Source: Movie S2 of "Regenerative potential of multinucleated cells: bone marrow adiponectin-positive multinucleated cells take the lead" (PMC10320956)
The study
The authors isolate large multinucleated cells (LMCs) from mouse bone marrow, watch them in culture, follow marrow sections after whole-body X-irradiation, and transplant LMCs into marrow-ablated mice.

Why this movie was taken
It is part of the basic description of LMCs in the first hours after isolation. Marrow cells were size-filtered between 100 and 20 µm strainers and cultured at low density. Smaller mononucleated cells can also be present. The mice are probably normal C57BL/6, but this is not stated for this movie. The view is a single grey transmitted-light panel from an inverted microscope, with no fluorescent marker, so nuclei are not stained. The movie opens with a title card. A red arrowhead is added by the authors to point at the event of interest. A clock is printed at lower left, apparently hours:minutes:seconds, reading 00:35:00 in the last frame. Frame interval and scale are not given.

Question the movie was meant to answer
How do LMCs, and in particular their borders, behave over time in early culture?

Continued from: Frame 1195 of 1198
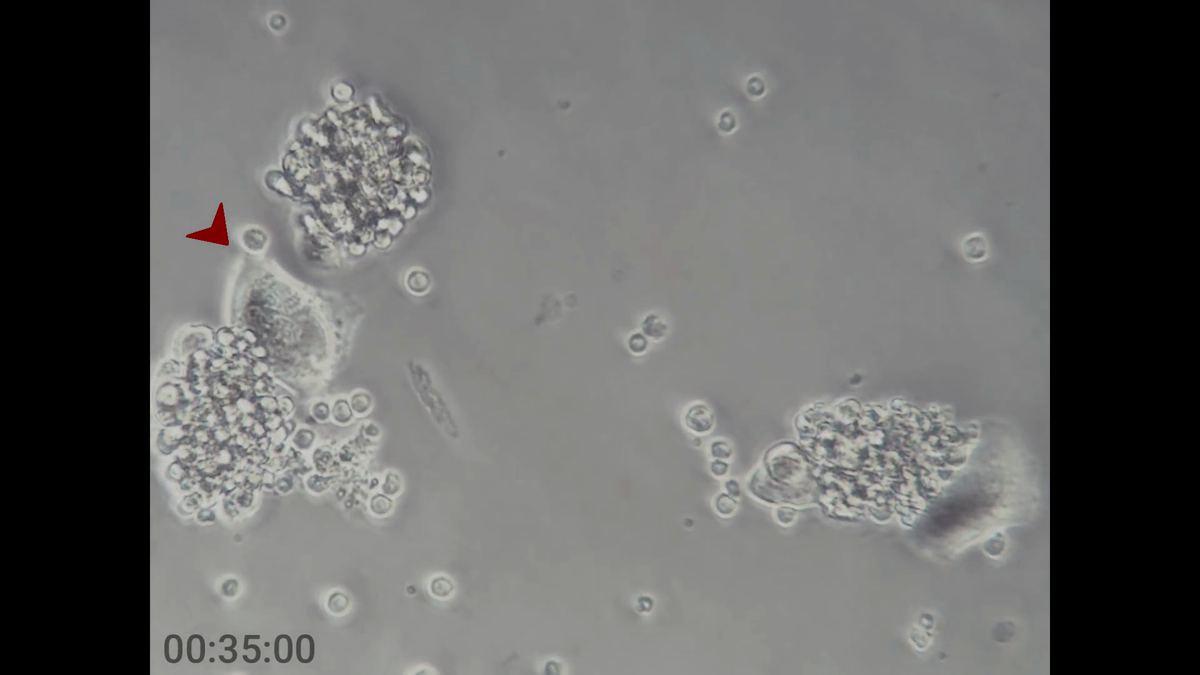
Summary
The probable giant cell slowly spreads a broad, thin pseudopod while its body stays in place. At clock zero it was rounded, five to six small-cell diameters across, with knobs only on its upper rim. An angular corner formed by about 5 minutes and a knob-tipped peak by about 7. The corner then advanced, with pauses, as a pale and later layered sheet: nearly two small-cell diameters by about 22 minutes and about two and a half by 35:00, roughly 0.5–0.7 µm per minute if small cells are 7–10 µm. The free side widened by about one diameter. Slow, persistent growth suggests an actin-supported sheet, but no marker shows actin.

The neighbouring mulberry-like mass extended a pale lobe twice from one flank: slowly from about 6 to 14 minutes, withdrawing by 19, then within about a minute near 28–29, flattening by 33 and rounding up again at 35. At about 32.5 minutes the block on the right-hand mass lost its straight edge in about 16 seconds. Small cells mostly drifted, but some moved by themselves, and two came away from mulberry-like masses as complete cells. Intermediate times assume the clock runs evenly.

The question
The movie answers this partly. LMC-like borders are dynamic within 35 minutes. The giant cell goes from a knobbly rim (frame 127) through a peaked corner (343) to a broad layered sheet (787–919) and a ruffled skirt (1195). This supports pseudopod formation, as a thin sheet rather than a long arm. In mouse marrow in vivo, most megakaryocytes enter sinusoids as large protrusions rather than fine proplatelets [PMC6211653], so a broad extension does not argue against a megakaryocyte. The authors' budding movie shows a similar granular giant cell emerging beside a mulberry-like mass and spreading.

The movie does not establish that any body is multinucleated, that the masses are single cells, which mechanism drives the borders, or any recruitment or fusion. It follows one field, without a nuclear stain, a scale or a stated time since isolation.

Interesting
1. Slow sheet growth and faster lobe cycling occur in touching bodies. I am confident that the behaviours differ, less so about why. The second lobe's rise is slower than a typical bleb's 10–30 seconds [PMC4632591]. Actin and membrane reporters with Arp2/3 or myosin inhibitors would separate the mechanisms; a viability dye would test for dying cells.

2. A granular cell leaves the left-hand mass's edge (visible by about 5 minutes, free by about 13), and a round cell comes out of the upper mass at about 34–35 minutes. These may be cells crawling out of clumps, the authors' budding, or exit from a host cell. I favour clumps, with low confidence; nuclear and membrane dyes from time zero would decide.

3. One small cell crosses the ragged body from about 26 to 33 minutes, keeping its outline. Crawling over or under it is likeliest. Marrow neutrophils can also pass through megakaryocytes within minutes and leave intact [PMC6494422]. Confocal imaging with CD41 and Ly6G, and β2-integrin blocking, would test this.

4. The block's collapse could be recoil of a tensed cortex or tipping of a fragment. A passing strand touched only the far end of the mass. Three-dimensional imaging and controlled flow would test this.

